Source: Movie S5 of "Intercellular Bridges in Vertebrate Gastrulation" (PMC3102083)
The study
The authors label the membranes of scattered cells in living zebrafish embryos and film them by confocal microscopy around gastrulation, to study the shapes of epiblast cells and the long, thin membrane processes, which they call intercellular bridges, that run between some of them.

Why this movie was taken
It follows one such process over time in an otherwise wild-type (AB) embryo. Green is mDendra2, a membrane-targeted (Lyn-anchored) fluorescent protein in its unconverted form. Expression is mosaic, so dark areas may contain unlabelled cells. There is no nuclear marker. It is a single panel, 8 frames of which about 5 are distinct. Red arrowheads added by the authors mark the process of interest; a white arrowhead, where present, marks a cell of interest. Embryos were mounted in agarose and imaged with a 40x water objective. Scale bar 25 µm. The exact stage and frame interval are not stated; the printed clock is cut off at the left edge, so elapsed time cannot be read.

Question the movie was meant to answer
What happens over time to the marked process and to the cells around it?

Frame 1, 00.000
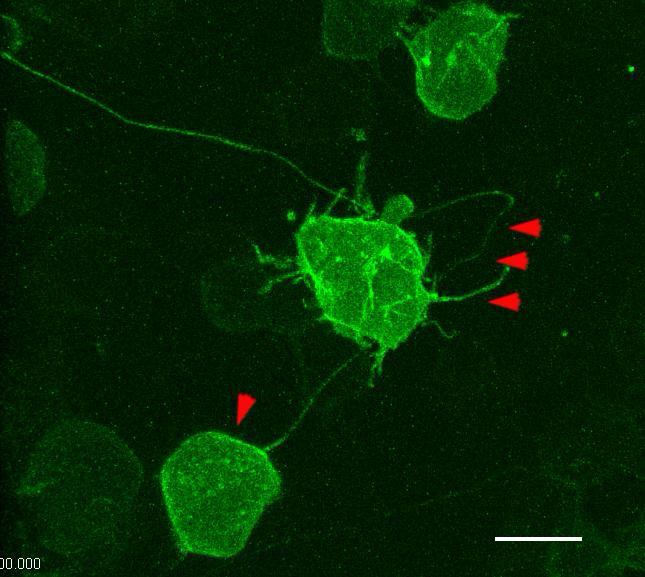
These are epiblast cells of a zebrafish embryo around gastrulation, closely packed cells that shift and divide as the germ layers form. Lyn-anchored mDendra2 coats the inner face of the plasma membrane, so even processes far too thin to show in a cytoplasmic view stand out. Because labelling is mosaic, the dark spaces probably hold unlabelled neighbours through which these processes thread. Such long connections can be made by a cell extending a filopodium, or left behind when daughter cells move apart before fully severing after division, as another movie of this study shows. The movie asks whether a marked process persists, retracts or breaks, and what its cells do meanwhile.

At the start, the central cell, roughly 35 µm across, has a very active-looking surface, with short, branched filopodia-like protrusions and a rounded bulb, perhaps a bleb. One thin process runs over 100 µm out of view; another spans about 40 µm, nearly straight, to a smooth-edged labelled cell, apparently linking the two. On the opposite flank, a thicker process and a fainter, sharply bent strand lie beside three of the arrowheads; the fourth points at the smooth-edged cell, about 10 µm from where the link joins it, so which process the authors mean is ambiguous. The slack, curved course of the opposite-flank pair suggests little tension, but whether they are one continuous process is unclear. Membrane label alone cannot show whether cytoplasm is shared, and one frame cannot reveal how these links arose.

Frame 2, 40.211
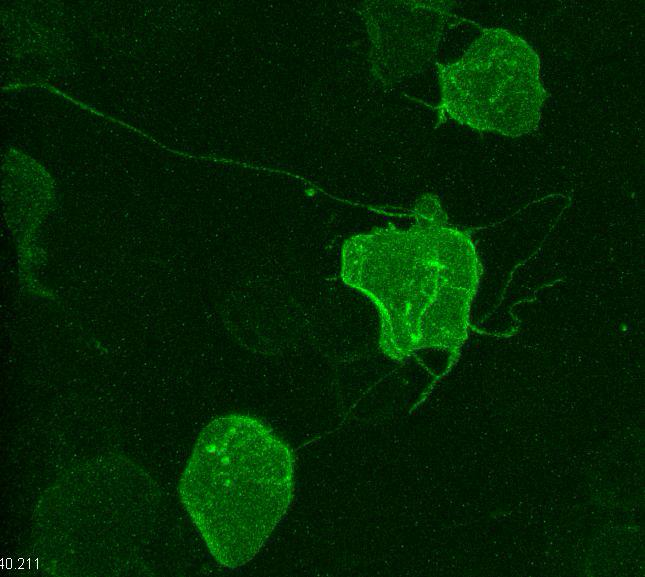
The long processes persist while the cells around them move and change shape, so these links outlast the short protrusions. The central cell has shifted about 15 µm, and its labelled neighbours have moved by differing amounts in roughly the same direction, which suggests tissue flow or drift plus some rearrangement. Even so, its process to the smooth-edged cell still spans about 40 µm with only slight bends, so the shift has neither stretched it nor left it obviously slack. It is about half as bright, whereas its two cells have faded by only 15 to 20%, so it has probably thinned or dipped partly out of the sharpest focus. The longest process also stays attached, its last 15 µm beside the central cell now resolved as two parallel strands running to the bulb.

Beside the formerly marked flank, the faint strand still arcs out and bends back toward the same cell, while the thicker process now shows a wavy tip of its own. They are therefore probably two processes, not one, though where they contact the cell is uncertain in projection.

The central cell has lost most filopodia on one flank, which is now smooth and indented, probably around an unlabelled neighbour, and carries a longer branched protrusion below. Its bulb is still present, which makes a transient bleb less certain. The linked cell has tapered and shows bright internal spots, possibly endocytic vesicles.

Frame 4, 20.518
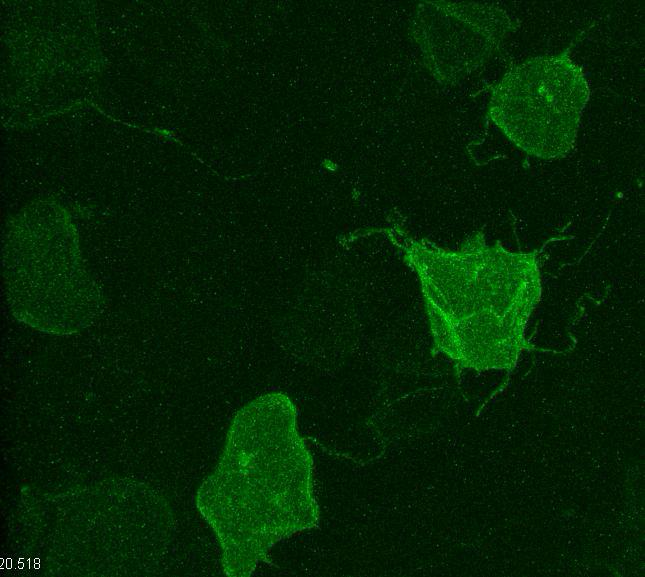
The longest process has apparently broken, while the link to the smooth-edged cell has survived. Its far portion, now thin and beaded, fades out about 45 µm from the central cell's body, and nothing above background joins the two, although the equally faint surviving link still shows. Fading of the label therefore does not explain the gap; breakage and retraction fit better, though loss from the imaged depth remains possible. The bright bits in the gap are weak evidence of breakup, because a similar bead lay beside the process while it was intact. The central cell has a branched, beaded protrusion about 20 µm long on that flank, but it springs from a corner more than 20 µm from where the process was last rooted, so it may be a remnant or a new filopodium. The kinked strand on the opposite flank has lost the limb that rose from the bulb; its other limb remains, running from a bright bead near the old bend and fading within a few micrometres of the cell. The wavy process beside it persists.

The surviving link has grown from about 40 to nearly 70 µm along its course, while its ends are only about 10 µm farther apart. It winds along the edge of a faintly labelled cell lying between its two cells. The added length comes without further dimming, so the link seems able to lengthen or pay out membrane, unless some of it was previously hidden in depth.

The central cell has become angular, with concave edges and new filopodia, and the linked cell has lost its smooth outline and put out protrusions. The bulb is no longer recognisable, so a long-lived bleb remains possible.

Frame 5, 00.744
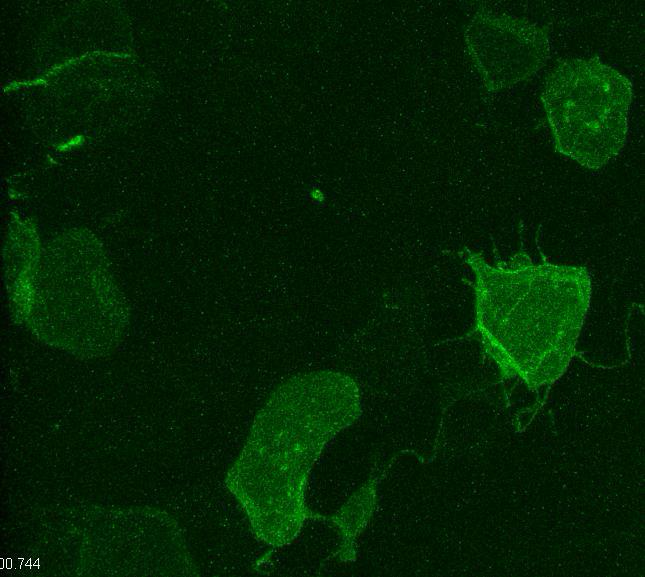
The surviving link persists, but it now reaches the linked cell through a spindle-shaped labelled body, joined to that cell by a continuous neck about 9 µm long. The body may be part of the linked cell, drawn out as the cell bends around a probable unlabelled neighbour, or membrane and cytoplasm swelling the process itself. A small separate cell entering the imaged depth is also possible, and without a nuclear marker these cannot be told apart. The process, about 55 µm long as far as the body, still winds slackly to the central cell, which has moved about 15 µm, somewhat farther than its partner.

The broken process has not reformed. Its thin beaded far portion is gone, which fits retraction or disintegration of that part, while one bright bead stays near its old course. A thicker bright strand farther back could be the retracted remnant or a cell edge. The branched protrusion on the central cell's flank has shortened to a tuft of about 10 µm, but as it may be an ordinary filopodium, its shrinking says little about the broken process.

The wavy process on the opposite flank now extends out of view, while the central cell puts out fresh filopodia and a small rounded bulge, probably a bleb.

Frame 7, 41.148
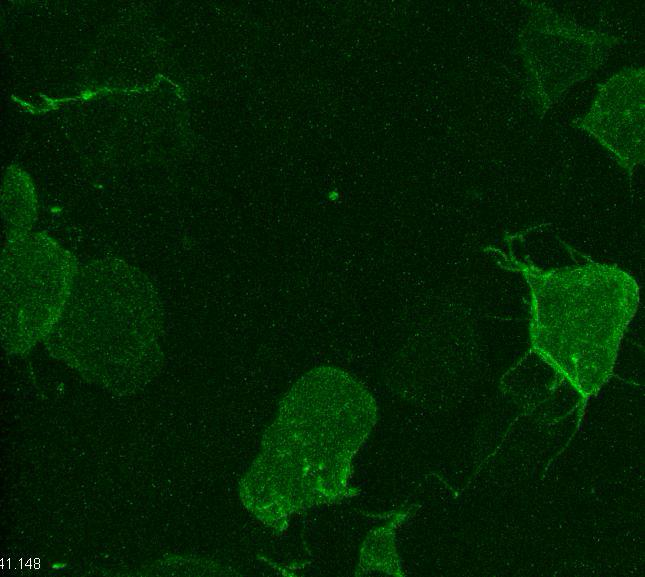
The marked link has probably broken or detached near its far end. The spindle-shaped body has shifted by more than 10 µm while the smooth-edged cell barely moved, and their joining neck is no longer continuous. The body's tip is now branched: one arm reaches back toward the smooth-edged cell and fades a few micrometres from it, possibly the parted neck, while the other points toward the end of the link. The body thus seems to have lost firm contact on both sides. Broader than before, it may be a separate labelled cell on which the link ended, or a piece pinched off the smooth-edged cell; the frames do not decide.

The central cell, carried another 15 µm or so away, keeps a process nearly 60 µm long that is straighter except for a sharp kink, then fades roughly 10 µm short of the body. Growing separation may have taken up the slack, though a section could have left the imaged depth.

The smooth-edged cell has rounded up from its bent shape, and its end nearest the body has become ragged, with bright short protrusions, so it is remodelling where the neck used to be.

The central cell's small bulge has gone, as expected of a bleb, while it has grown a branched tuft at one corner and a process about 25 µm long below. It therefore still makes new protrusions as older connections fail.

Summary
Epiblast cells shift among largely unlabelled neighbours while thin membrane processes trail, bend, lengthen and sometimes fail. From 00.000 to 40.211, the central cell keeps a process over 100 µm long and a nearly straight link of about 40 µm toward a smooth-edged cell. By 20.518 the long process has apparently broken, leaving a beaded far portion and a gap of about 45 µm to the cell. The other link survives on a slack, looping path of nearly 70 µm around a faintly labelled cell. At 00.744 it reaches a spindle-shaped labelled body, which a neck joins to the smooth-edged cell. By 41.148 the neck is no longer continuous, the body has moved away and the link fades short of it. The central cell moves about 65 µm overall, roughly twice as far as the smooth-edged cell, and remodels its filopodia in every frame. Its steps are similar, 14 to 18 µm each, which fits equal intervals; the clock readings allow some unknown whole minutes plus 40 s. Another movie of this study, filmed every 4 min 50 s, shows the same seconds at every second frame, so intervals of 9 min 40 s are a plausible guess, giving about 1.6 µm/min.

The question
Arrowheads mark three places on the flank opposite the link and one on the smooth-edged cell, so the intended process is ambiguous. Taking it to be the link, it persists through four distinct frames, lengthening and winding as its cells separate, then probably breaks or detaches near its far end at 41.148. On the opposite flank, the kinked strand loses one limb by 20.518, while its wavy neighbour persists and leaves view at 00.744. Around them, cells move by unequal amounts, bend, and make and lose protrusions, and the smooth-edged cell becomes ragged beside the lost neck. The movie answers the question partly. Persistence and remodelling are clear (00.000 to 00.744), but the final break could be loss from the imaged depth, and the link's true partner is uncertain. Failure is not the rule: a bridge in another movie of this study lasts over an hour. Neither the link's origin nor cytoplasmic sharing is shown.

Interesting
The link lengthens from about 40 to nearly 70 µm between 40.211 and 20.518, while its ends separate by only about 10 µm and it does not dim further. Simple stretching does not explain this. It may draw in membrane from its cells, though earlier out-of-plane slack could also contribute. I am moderately sure. Deeper, faster stacks would give its 3D length, and photoconverting mDendra2 in one cell would show whether membrane flows into it.

The spindle-shaped body that appears at 00.744 and separates by 41.148 could be a neighbouring cell or a piece pinched from the smooth-edged cell. I favour a cell, with low confidence. A nuclear marker and photoconversion of the smooth-edged cell beforehand would distinguish them.

At 00.744 and 41.148 the central cell's branched tuft lies on the side it is moving away from, while much of its forward edge is smooth. These could be retraction fibres left by adhesions, but a labelled neighbour moves in a similar direction at a similar pace, so tissue flow may carry the cell passively. I am unsure. Tracking movement relative to neighbours, with actin and E-cadherin reporters, would test this.

